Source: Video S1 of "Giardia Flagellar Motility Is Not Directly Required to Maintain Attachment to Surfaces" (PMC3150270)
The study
The authors ask how Giardia intestinalis trophozoites attach to surfaces and what part, if any, flagellar beating plays. They image contacts between living cells and glass, in wild type and in cells with altered flagella.

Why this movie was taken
It is the wild-type reference. A living, untreated trophozoite (strain WBC6) is filmed on warmed glass (35-37°C) by TIRF microscopy, 100x objective. The plasma membrane is stained with CellMask Orange (shown red). Only membrane within about 100 nm of the glass is lit, so bright means close to the glass and dark means farther away or absent. Single panel. Structures named in the paper: ventral disc (its rim is the lateral crest), bare area (inside the disc), lateral shield (on either side of the cell body), ventrolateral flange and ventral flagella. Methods give 10 ms exposures every 30-60 ms, but the timing of this file is uncertain; no clock or scale bar is visible in the two frames seen.

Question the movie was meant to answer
Which parts of the cell come close to the glass as it attaches and detaches, and how do these contacts change over time?

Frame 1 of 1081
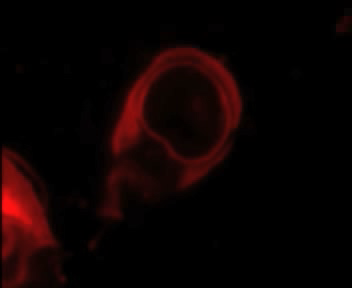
The Giardia trophozoite holds its ventral disc close to the glass. The disc is a shallow cup built from a spiral microtubule array and edged by the lateral crest; in the gut, its grip keeps the parasite from being swept away. Suction beneath the disc is a long-standing explanation, with one model having the ventral flagella drive it by pumping fluid out through the groove behind the disc. This wild-type recording should show which membranes approach the glass, and in what order, as a cell attaches and detaches.

One image cannot tell whether this cell is attached or only skimming. Its lateral crest traces an apparently unbroken loop, including the indented posterior margin near the ventral groove, so the whole rim lies within about 100 nm of the glass, which a seal would require but does not prove. Lateral shield or neighbouring membrane presses close mainly on one flank, and the outer band curving around the anterior is probably ventrolateral flange. Inside the disc, the membrane is mostly held out of range; one faint patch may be the bare area, or only weak background. Behind the disc the groove region is mostly dark, apart from a faint hooked strand, probably a ventral flagellum, and a tail partly within range. A single frame cannot show flagellar beating or prove suction.

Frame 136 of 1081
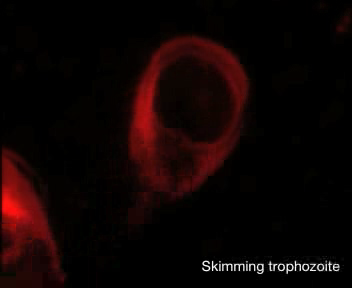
The trophozoite is now skimming, as the caption says: after a long held opening image it moves off from exactly that position, gliding forward by about a fifth of a disc width and pivoting about 10° while its neighbour stays put. The cell in the opening image is therefore the start of this sequence, and a complete crest outline did not mean that it was fixed to the glass.

The lateral crest does not vanish as the cell sets off. Around the anterior it stays distinct from the outer ventrolateral flange, and along the indented posterior margin it persists as a thin line that grows fainter before compression smears this region. The rear of the rim may be easing off the glass slightly. The membrane along one flank first weakens and then comes closer again, probably as the body rocks. The disc interior remains out of range, its faint patch fading, and the tail contact breaks up.

Flagella probably power the skimming, but their beating is not visible here.

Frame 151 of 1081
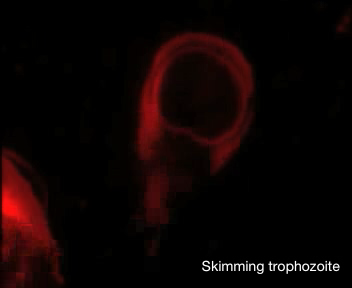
The trophozoite keeps gliding, and its disc rim loosens at the rear rather than arriving: the lateral crest has been near the glass since the start, but along the indented posterior margin it now fades almost to background, most clearly midway, and then starts to return. The shoulder membrane on both flanks weakens over the same stretch, so the posterior body probably tips slightly away from the glass and settles back. A crest line this faint could not be assumed to seal.

Around the anterior, two concentric lines persist, probably crest inside and flange outside, with membrane held slightly higher between them, so the front of the cell stays down while the rear lifts. The disc interior remains out of range, with no sign of the bare area descending.

The cell advances by roughly another eighth of a disc width and pivots several degrees relative to its stationary neighbour, so it is not firmly fixed. Meanwhile, the tail touches, fades and returns, probably through flexing of the caudal region; individual flagella remain unresolved.

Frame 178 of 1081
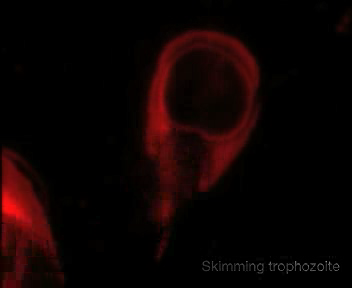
The trophozoite keeps skimming with its lateral crest close to the glass: it holds nearly the same place for most of the interval, then creeps forward near the end while its neighbour stays put. The crest, which had faded at the rear, again forms a thin, nearly continuous loop, including the indented posterior margin. A rim within TIRF range is therefore compatible with movement, and its outline alone cannot show that the disc is sealed or gripping. The disc interior, including the bare area, remains out of range.

The flagella show more clearly than in the opening image. Curved strands briefly appear behind the disc and change shape between sightings; these are probably ventral flagella sweeping near the glass, although folds of groove membrane could look similar. The tail briefly resolves into slender processes, probably caudal flagella, so some of the flexing I inferred earlier may have been theirs. Compression smears this region between clearer views, so neither beat frequency nor wave direction can be read, and their link to the creep remains a guess.

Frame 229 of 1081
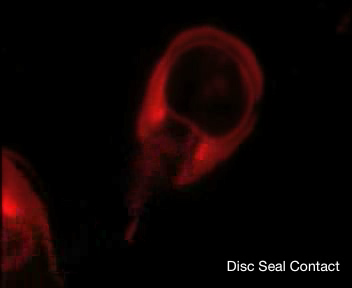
The trophozoite is passing from skimming to disc contact, which the caption now calls a seal. The lateral crest stays within range all the way round, and its posterior segment becomes crisper, so the rim probably sits closer or steadier against the glass. The disc holds its place to within about a twentieth of its width while the cell pivots about 11° around it, swinging the tail sideways. A closed crest therefore still permits rotation, and the outline cannot show whether it is fluid-tight.

The lateral shields probably begin to load next. The membrane at the disc's posterior shoulder brightens and stays bright on one flank; on the other it brightens, fades and returns, suggesting intermittent contact, perhaps from rocking, though compression exaggerates its edges. Ventral flagella may drive the pivot, but their strands are too smeared to follow. A very faint patch within the disc is slightly clearer; it may be the bare area nearing range, but could be weak background.

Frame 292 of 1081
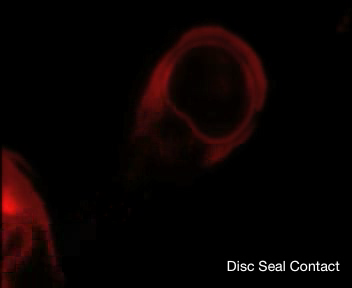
The trophozoite keeps its disc rim down while its posterior body lifts, so crest contact and lateral shield contact can come apart. For most of the interval one shield stays close to the glass, while the shoulder on the other flank loads and lifts several times, each time less strongly than at first; the tail still touches. Late and quickly, both shields lose contact from the rear forward, the tail leaves range and the ventral groove region darkens. The lateral crest remains a continuous thin loop, and the neighbour stays bright, so dimmer illumination is an unlikely cause.

The cell also pivots by about 7° around its disc, in small steps that come before the rear lifts, so the rim does not lock it in place and the lift is not needed for this turning. Flagellar or caudal movement probably tips the rear upward. In the clearest view just before the lift, folded strands, probably ventral flagella, lie in the groove, but no stroke can be tied to the tipping. The shield loading I inferred earlier was therefore not yet a lasting stage of attachment. The faint patch within the disc strengthens briefly, then fades, giving no evidence that the bare area has descended for good.

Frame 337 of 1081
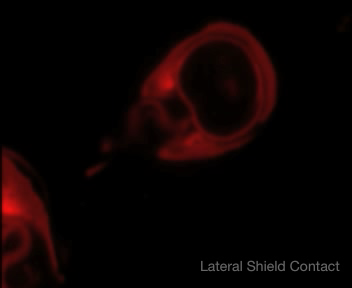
The trophozoite pivots sharply on its disc while its rear is off the glass, then begins loading its lateral shields behind an already closed lateral crest. It turns by about 15°, quickly and early, with only a small shift of the disc; at that moment both shields are at their weakest and the tail is out of range. The shoulders and tail come back down as the turn ends. Lifted shields may free the body to turn, but this is one coincidence.

The shoulder membrane on both flanks then weakens again, most on one side, before returning strongly as the caption changes to lateral shield contact. The rear lift I described was therefore a passing tilt. This in-and-out contact suggests a body rocking on its rim, though periodic compression refreshes probably exaggerate the steps. After the turn the cell nearly holds its place, so the added contact may be helping to steady it; that link is a guess. A looping strand reappears behind the disc, probably a ventral flagellum, and a slender caudal process touches down; the beat cannot be followed.

The faint patch inside the disc travels with the cell, making bare-area membrane likelier than fixed background. It remains much dimmer than the shields, so firm contact there is not shown.

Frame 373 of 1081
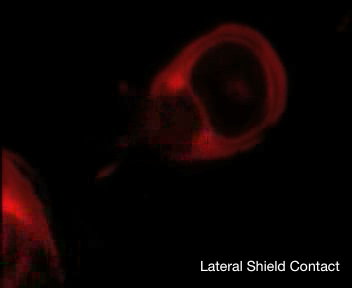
The trophozoite is adding lateral shield contact but is not yet anchored: it slides obliquely forward, mostly in the second half of the interval, while its neighbour stays put. This weakens my guess that shield contact steadies the cell. The shield on one flank stays bright at the shoulder throughout; the other brightens to match it midway, then looks weaker, though compression smears that fading. Contact may therefore load unevenly as the body rocks. The lateral crest remains a continuous loop throughout, so a closed rim plus shield contact still permits sliding.

Behind the disc, the probable ventral flagellar strands change from a folded loop to a more diffuse ring. The stationary neighbour's strands also change shape, so flagellar movement alone need not displace a cell; whether it drives this slide is unresolved.

The patch inside the disc again travels with the cell and is slightly clearer, strengthening its identity as bare-area membrane. It stays far dimmer than the shields, so the bare area is at most nearing the glass.

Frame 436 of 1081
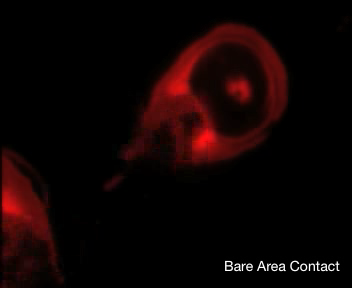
The trophozoite's bare area now comes within TIRF range, adding a central contact inside the disc's closed rim. The bare area lacks the microtubules that stiffen the surrounding disc [PMC3243723], so it may be a compliant patch drawn down by low pressure beneath the disc, or pushed down as the body presses closer. The images cannot distinguish these.

The lateral shields load first. Both flanks weaken early and the groove region darkens; then both shoulders strengthen, and the one that had faded more becomes very bright. The bare area, faint until then, brightens last and quickly, about fivefold, into a patch with an uneven, darker centre, while the disc membrane around it stays out of range. The posterior crest brightens over the same stretch, so the rim and body probably press closer together. The neighbour's similar brightness argues against stronger illumination.

The disc holds almost the same place throughout, even before the bare area descends, so that contact alone does not explain the pause. The tail leaves range and returns with a slight swing, so the caudal region remains mobile.

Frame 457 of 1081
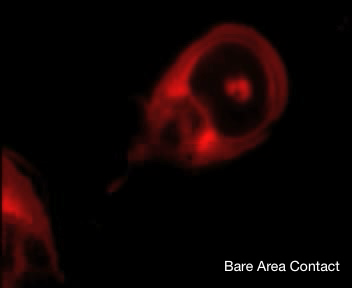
The trophozoite keeps its bare area close to the glass for the little of this interval that is real movement, and the signal there is still rising slightly when the picture freezes. This central contact is much stronger than the earlier faint signals and coincides with a continuous lateral crest and strong lateral shield contact on both flanks. How long it lasts is not shown, so a lasting hold cannot be told from a long touch. The patch keeps its size and uneven, darker centre, and the disc membrane around it stays out of range, so the disc has not simply flattened. The cell body neither slides nor pivots while it can still be followed, as expected of firmer attachment, though this is too short to show that the bare area provides the hold.

Behind the disc, the probable ventral flagellar strands change early, then resolve into curved bands around dark gaps as compression clears. They then stay fixed, as do the neighbour's strands and the tail. Such simultaneous stillness in both cells marks a held image at the caption rather than flagella stopping, so most of the interval adds no evidence of stable attachment.

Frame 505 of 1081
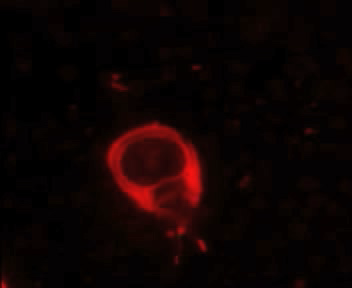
The first trophozoite's attachment sequence ends with its bare area still close to the glass: cell, neighbour and flagellar strands stay fixed until the caption fades, which supports a held image and says nothing about how long the contact lasts. The recording then cuts to what is probably a different cell, or at least a separate episode, so the missing bare-area patch must not be read as release.

This trophozoite is already in extensive contact. Its lateral crest forms a continuous loop, including a thin posterior edge along the groove, and both lateral shields lie close, one along a longer stretch of flank. Its bare area shows only a diffuse glow, hard to tell from the raised background, so rim and shield contact are present without clear central contact. Faint strands in the groove are probably ventral flagella, while separate points behind the body suggest caudal or other posterior flagella touching intermittently along their length. One view cannot show whether this cell is attaching, holding or about to detach.

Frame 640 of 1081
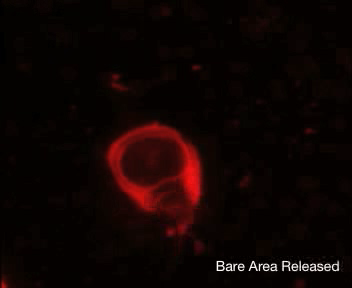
The trophozoite is presented as beginning detachment, with its bare area already released while the rest of its ventral contacts mostly hold. The captions supply that reading, because the release itself is not visible: the central glow is as faint now as when this episode opened. If the staging is right, the bare area, last to come close in the attaching cell, is first to let go here. Easing of low pressure beneath the disc, or a slight lift of the body, could explain that, but neither can be seen.

The lateral crest remains a continuous loop and its disc keeps its place relative to fixed specks on the glass, so losing central contact does not by itself free the cell. One lateral shield stays close; on the other flank, the contact shrinks from the rear near the end and then largely returns, so that side of the body is already rocking.

Most of this interval is a held title image. Once movement resumes, the probable ventral flagellar strands adopt a new curve in the groove, and the posterior flagellar contacts dim or shift. Those flagella therefore probably keep moving while the disc stays put, though compression blurs them.

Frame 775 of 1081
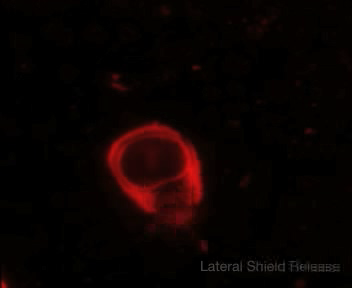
The trophozoite's disc rim briefly opens and closes again while its lateral shields flicker, so early detachment here is reversible. Both shields first weaken sharply at the rear and the groove region darkens, as if the posterior body tips away from the glass. At the deepest point, the lateral crest loses contact along part of the posterior margin beside the groove, leaving a hook only on the flank of the less stable shield; the crest line then returns with the shields. The anterior rim dims only slightly and fixed specks change little, so this is not an illumination change. The disc barely shifts, so a short gap in the rim does not by itself free the cell.

Afterwards, one shield stays close, while the other repeatedly strengthens and weakens. Both are in contact as the "Lateral Shield Release" caption fades in, so lasting release is not yet shown.

Posterior flagellar contacts fade during the rear lift, then flare several times, both when the less stable shield is weak and when it is strongly down. They show no consistent pairing with shield contact, so whether caudal flexion or flagella pushing on the glass rocks the body is a guess. The bare area remains only a faint glow.

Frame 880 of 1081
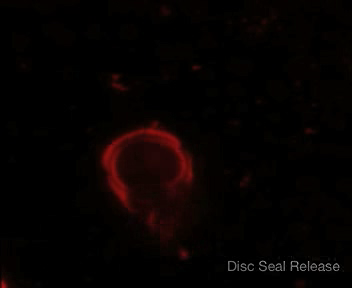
The trophozoite now opens its disc rim at the posterior margin beside the ventral groove, and this time the gap does not close, where it would let fluid under the disc and end any suction. The groove margin is one of two disc regions where, in other work, loss of contact lets fluid in and disrupts attachment [PMC8986099].

The shields go first: both are close early on, then the less stable one retracts toward the anterior and the other thins. The posterior crest briefly persists as a thin line, then leaves TIRF range, fading first toward the flank with the longer shield contact and leaving a short hook on the other, so the loop becomes an arch open to the rear. Fixed specks dim only slightly, so the loss is real. Contact thus peels from rear to front, probably as the posterior body lifts.

Once the rim is open, the disc holds briefly, then shifts sideways and slightly rearward by a few hundredths of its width as the tail swings. That timing fits a lost grip, although neither a closed rim prevented movement in the attaching cell nor a brief gap caused it here earlier. Posterior flagellar contacts come and go, but whether they lever the body up is unresolved. With bare-area release known only from the caption, the order roughly reverses attachment.

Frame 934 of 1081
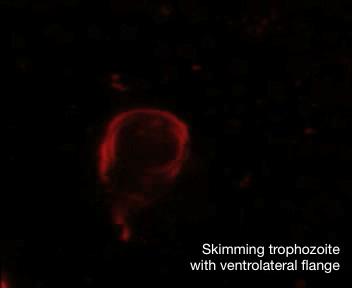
The trophozoite has gone back to skimming: with its disc rim open at the rear, it glides forward while staying close to the glass along its anterior edge and flanks. It holds almost still at first, then advances steadily by roughly a quarter of a disc width past specks that stay fixed, so the stage is not drifting. The caption assigns the remaining contact to the ventrolateral flange, though part of the inner band is probably still lateral crest. The anterior band thins, and the long flank contact lengthens briefly before shortening from the rear, while the other flank keeps a faint inward hook, probably a remnant of posterior crest.

The tail tip stays in touch and swings across the body axis as the cell pivots and advances, consistent with caudal flexion steering it. Ventral or other flagella probably supply the thrust, but the posterior strands are too blurred to show a beat. The earlier slight rearward shift did not continue, so it was probably part of rocking free.

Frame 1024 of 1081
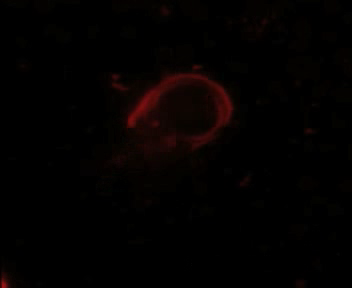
The detached trophozoite keeps skimming, gliding about two-thirds of a disc width while turning roughly 30-40° toward the flank that carries the hooked posterior remnant. Most of the turn comes early, and then the cell advances along its new axis. Its anterior and flank membrane stays within range, but the rim remains open at the rear, so it neither lifts away nor reseals.

Two faint points inside the disc stay fixed on the glass while the cell passes over them, ending near the open rear. They are therefore stuck specks rather than bare-area membrane. They lay beneath the anterior rim, not the centre, while this cell was attached, so they do not account for the weak central glow seen then. Their undisturbed passage fits a disc interior arched above the glass.

On the hooked flank, two lines separate again, probably crest inside and flange outside. The tail touches intermittently, briefly as a slender process, then nearly leaves range, so continuous tail contact is not needed for gliding. Flagella probably supply the thrust, but no beat is resolved.

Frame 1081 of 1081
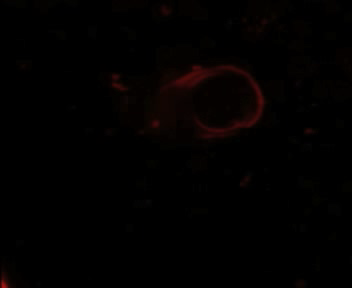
The trophozoite keeps skimming to the end, advancing steadily by about half a disc width while still turning toward the hooked flank. Its steady advance suggests sustained thrust, probably flagellar, with little sticking at the remaining contacts.

Those contacts are being redistributed. The anterior band thins to a narrow line and the long flank contact retracts from the rear, probably as the flange lifts. On the hooked flank, the crest line sharpens and curls farther around the posterior margin, with a separate flange line outside it. The rim is therefore closer to closing than before but still has a rear gap, so resealing is not shown. Fixed specks stay visible, arguing against dimming.

A slender curved process, probably a caudal or other posterior flagellum, touches behind the body; its far end lingers, then fades while the glide continues. Losing the grip thus returns this cell to skimming; departure from the glass is never seen.

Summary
*Giardia* grips with a microtubule-stiffened ventral disc; its lateral crest could seal a chamber beneath it. CellMask TIRF shows which membranes lie near glass, not force or pressure. Times are frame numbers, because true timing is uncertain and some captioned stretches are held images.

The first trophozoite skims with its lateral crest already near the glass: the loop is visible from the start (1-136), fades at the rear as the cell glides (by 151), returns (178) and sharpens while the cell pivots (229). The lateral shields touch, lift (292) and reload (337-373); the cell turns about 15° while the rear is lifted, and still slides once the shields are down. Shield contact strengthens, then the bare area descends (by 436) just before the picture is held (457).

After a cut, probably to another cell, the bare area gives only a faint glow (505-640). Shield contact flickers, and the posterior rim opens and recloses (by 775). The shields then fail and the posterior crest opens and stays open (by 880). The cell shifts, then glides forward and turns on its remaining crest and flange contacts (934-1081). Flagella probably supply thrust, but no beat is resolved.

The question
Partly answered. The flange, lateral crest, lateral shields and bare area all come near the glass, with intermittent tail or posterior flagellar contacts. Other work describes four stages: flange skimming, crest seal, lateral shields, bare area [PMC9089883]. Here shields before bare area is clear (292-436), but flange before crest is not shown, because the crest is close from the first image; it weakens and then firms (136-229). Detachment shows shield loss and a reversible rim gap (640-775), then lasting opening of the posterior crest (775-880) and a return to skimming (934-1081). This roughly reverses attachment, but bare-area release is known only from the caption (640). The two sequences probably come from different cells, one example each. Contact does not measure suction, and the movie cannot establish the flagella's role in attachment.

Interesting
1. The first cell pivots and slides with its crest loop apparently closed (178-373). The rim may slide as a low-friction seal, or leak through unresolved gaps. I am confident of the movement, unsure of the cause. Test: combine TIRF with fluid-tracer entry and controlled shear.

2. Shield contacts load and lift repeatedly, often unevenly between flanks (229-373, 640-775). In the second cell, one deep lift opens the posterior rim, which closes again while the disc barely moves, long before the lasting opening. Posterior flagellar contacts flare without consistent pairing to the shields. Confidence is high for the gap, moderate for rocking, low for cause. Test: fast, uncompressed TIRF with labelled flagella and fluid tracer, to see whether fluid enters during brief gaps, in cells with normal and altered flagella.

3. The bare area descends as a compact patch with a darker centre while the surrounding disc stays arched (436-457). It may be compliant membrane drawn down by low pressure or pushed down by the body; the posterior crest and shields strengthen at the same time. I am confident of the pattern, unsure of the mechanism. Test: map gap height by multi-angle TIRF while changing pressure beneath attached cells through micropores.

